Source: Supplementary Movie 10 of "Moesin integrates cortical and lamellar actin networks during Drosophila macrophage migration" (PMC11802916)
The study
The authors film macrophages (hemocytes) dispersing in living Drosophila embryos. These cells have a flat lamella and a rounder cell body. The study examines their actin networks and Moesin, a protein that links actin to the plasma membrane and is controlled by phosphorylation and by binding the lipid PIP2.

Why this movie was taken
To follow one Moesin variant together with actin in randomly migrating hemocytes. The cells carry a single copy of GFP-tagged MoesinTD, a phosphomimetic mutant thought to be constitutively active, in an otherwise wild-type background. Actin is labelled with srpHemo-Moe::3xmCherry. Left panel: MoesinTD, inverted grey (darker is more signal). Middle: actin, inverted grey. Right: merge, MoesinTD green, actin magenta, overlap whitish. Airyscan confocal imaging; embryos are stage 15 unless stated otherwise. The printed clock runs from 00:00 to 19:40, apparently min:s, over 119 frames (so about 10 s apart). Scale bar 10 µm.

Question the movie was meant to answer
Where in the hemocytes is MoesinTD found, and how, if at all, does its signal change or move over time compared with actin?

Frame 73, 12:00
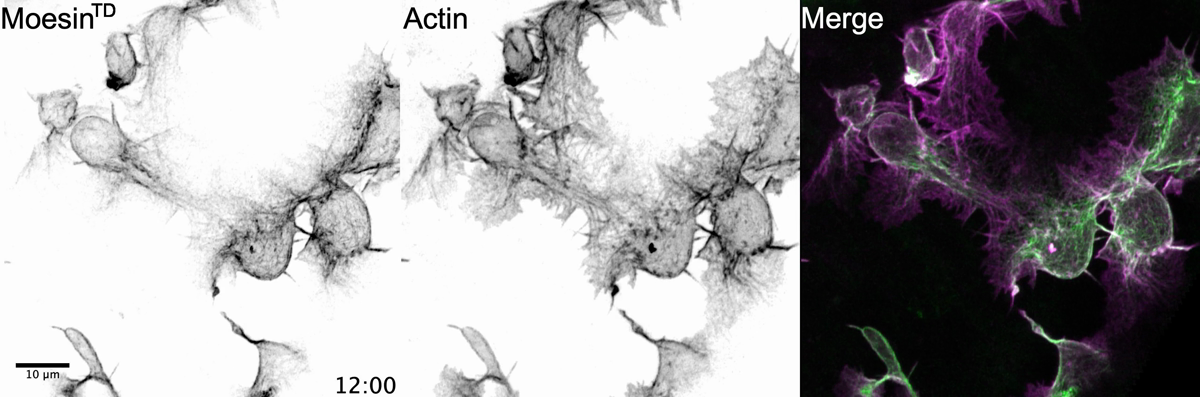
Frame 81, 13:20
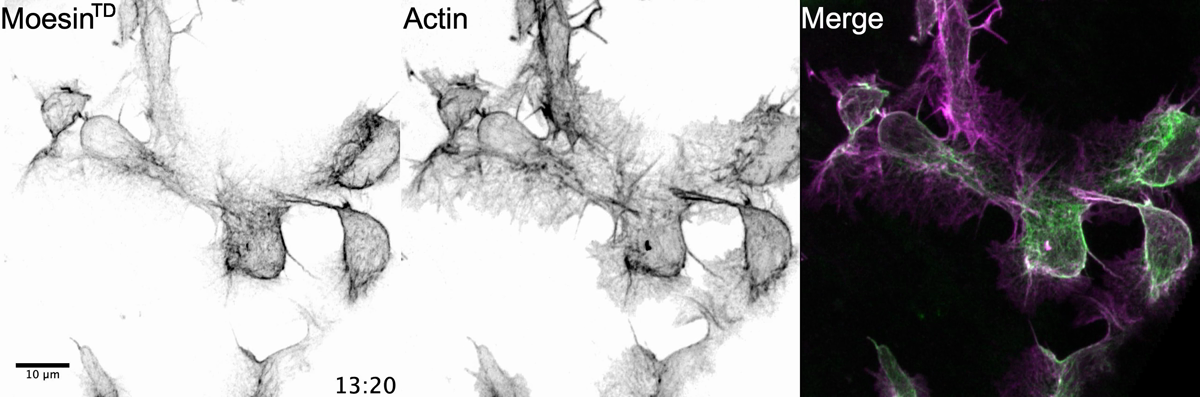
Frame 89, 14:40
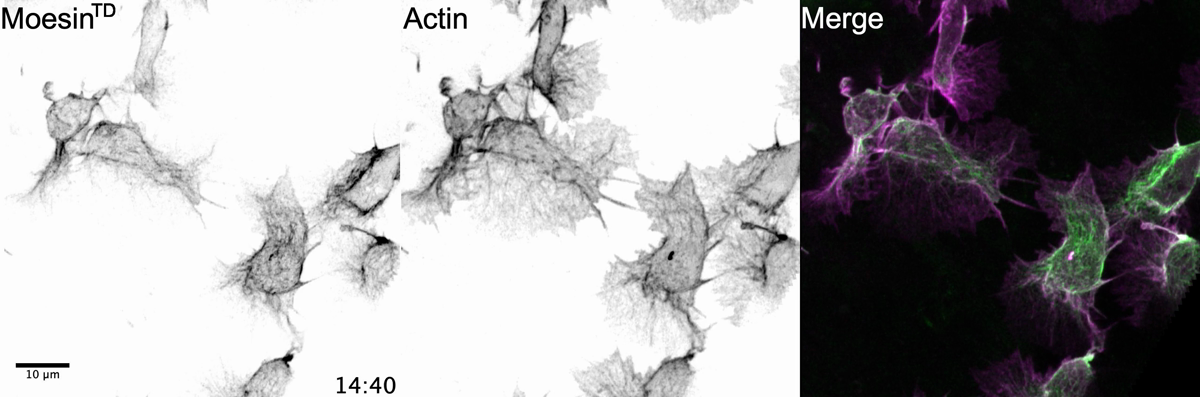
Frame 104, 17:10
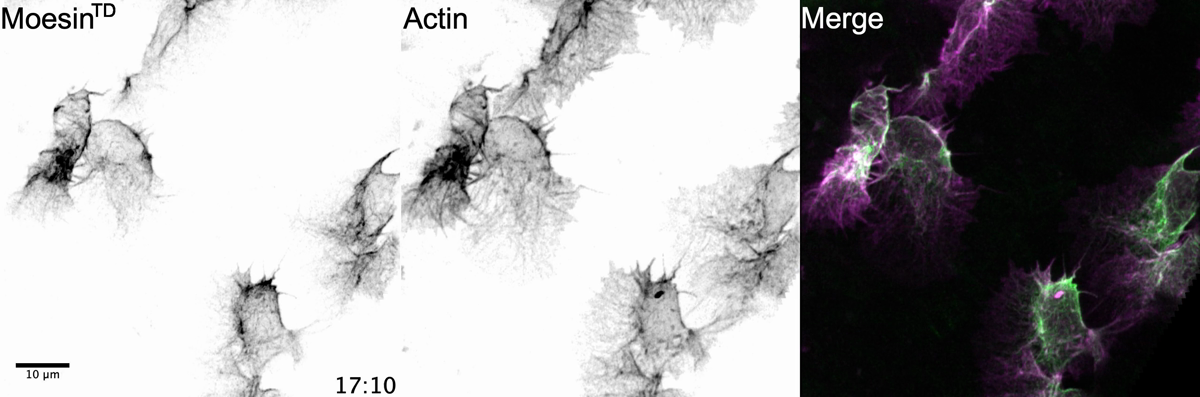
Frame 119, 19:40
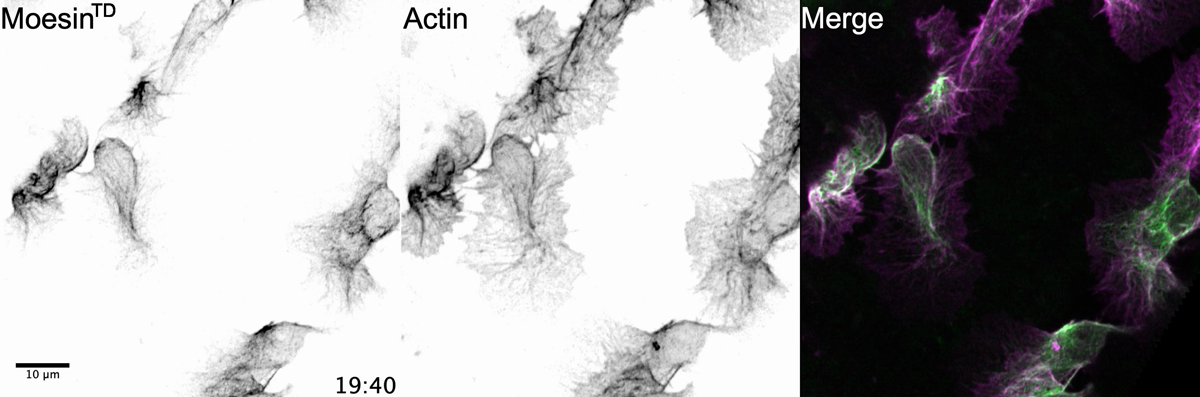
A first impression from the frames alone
Local MoesinTD loss may precede conversion of a rear or flank into a protrusion. Seen: the trailing-pole patch fades by about 17:40-17:50, and the same spiky flank has spread a MoesinTD-poor actin fan by 19:20. Two earlier episodes look similar: a dense focus disperses and a small sheet appears at that tip, and a body patch disperses as a broad lamella spreads. Inference: releasing the membrane-cortex link may permit protrusion, so polarity could switch by local release as well as by new actin assembly. Lower membrane-cortex attachment favours protrusion in other migrating cells, but this movie shows only an order of events, and not every fan need follow it.

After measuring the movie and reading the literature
Moesin loss before protrusion: weak and inconsistent
In one movie of fly macrophages carrying an always-on Moesin, the clearest fading patch did not become the new protrusion, only one of three proposed episodes kept the proposed order, and Moesin fell before 22 of 41 protrusions from Moesin-rich edges when about 19 were expected from matched still edges.

Hemocytes push out a thin actin sheet at the front and keep a Moesin-rich cortex round the cell body. The first reader proposed that local loss of active Moesin lets a rear or flank become a front. A test of cause, by releasing or recruiting Moesin locally, cannot be done on this movie. Order in time can be checked.

Only one of three named episodes keeps the proposed order. In the main one the patch fades, as does actin, but a sheet was already present lower on the flank and swept upward, reaching successive levels at frames 112-113, 115-116, 117 and 119. Where it crossed y160-174, MoesinTD had fallen to 82, recovered to 132 and stayed near 100-110. Higher up it was lower than at its peak when the fan passed. The second episode, a tip, keeps the order, though actin falls more steeply and the display is saturated. In the third the lamella shrinks by half while the patch disperses.

Over all 90 separate onsets, mean edge MoesinTD was flat before advance and dropped as the edge moved, as did actin. Moesin-rich edges are the fair test. There MoesinTD fell by over 20% before 22 of 41 onsets, with 18.9 expected from matched still edges (p=0.20). A looser definition of onset gave 29 of 51 against 22.1 (p=0.031), and 24 of 51 against 17.8 for a fall beyond actin (p=0.045), uncorrected for the settings tried. These go against my reading and are why I do not exclude a minority effect. Points that lost MoesinTD protruded 109 of 1310 times, others 118 of 1918; the interval on that difference includes zero. The richest edges protruded about half as often, but so did the actin-richest. An earlier statistic, dropped because its controls drifted, had favoured the reader.

My preferred reading is that retraction gathers actin and MoesinTD into a passing focus and that ordinary lamella returns afterwards. The focus, its fading and the sideways spread are seen; what builds the focus is inferred. A membrane-proximal actin reporter showed no fall before protrusion at 30 s sampling, which is weak support.

The paper shows the underlying gradient and co-flow and still images of MoesinTD patches, but not this timing. Release before protrusion is already claimed in other cells, as stated in the nearest paper I opened; reduced attachment in zebrafish gave fewer lamellipodia. This is a known idea with weak, threshold-dependent support here.

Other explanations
1) Local MoesinTD release permits protrusion. For: episode 2; 29 of 51 rich onsets fell first and 24 of 51 fell more than actin at the looser setting (p=0.031, 0.045); richest quartile protrudes at 3.0 vs about 6%; 8.3 vs 6.2% protrusion after a fall; published in other cells. Against: 2 of 3 named episodes do not follow it; not significant at the main setting (22 of 41, p=0.20); actin falls as well; the 8.3 vs 6.2% difference has a CI including zero. About 20%, as a contributor at some rich sites.
2) Focus, z change or display saturation creates the fading. For: foci in episodes 2 and 3 are saturated. Against: structures stay sharp and move coherently. About 5%.
3) Contact with neighbours sets up both the focus and the later lamella. For: all three cells touch neighbours, and the paper links Moesin to contact inhibition (Fig. 3d text). Not tested. About 10%.

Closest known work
Nearest opened: PMC11378911 (passages), endothelial cells: ERMs are activated in retractions (19 protrusion-to-retraction events in its ezrin plot), and it states that earlier studies found a local fall in membrane-proximal actin or ezrin before protrusion. Same idea; differs in cell type, reporter and timing data.
The primary papers for that statement, PMC8283920 (Bisaria 2020) and PMC7908823 (Welf 2020, 'Actin-membrane release initiates cell protrusions'), were tried and could not be opened.
PMC2994655 (passages): lower ERM attachment in zebrafish mesendoderm gives more blebs and fewer lamellipodia, against a simple release-makes-a-sheet rule.
PMC11535515 (abstract only): ERM-null macrophages still form lamellipodia. PMC6718686 (abstract only): Moesin restricts protrusion in fly border cells.
Left as new: only the question whether phosphomimetic Moesin in hemocytes does the same, which this movie does not establish.

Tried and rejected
Lagged cross-correlation, -8 to +8 frames: no leading signal. First matched-control statistic: p=0.0003 over all onsets, replaced because its controls drifted (+0.49), through ratios of near-zero signals as I infer; the replacement was chosen after seeing that result. Nine threshold settings: all mean differences negative (-0.02 to -0.24), CIs include or touch zero. Per-onset counts against matched still edges at two settings. Spike-ins of 20, 30, 50% recovered. Movie 6 ratio test: coarse, non-independent; its log ratios differ between onset and control edges in baseline (0.0 vs about 0.45 with F-tractin). Touching cells merge in the mask, so only free edges count.

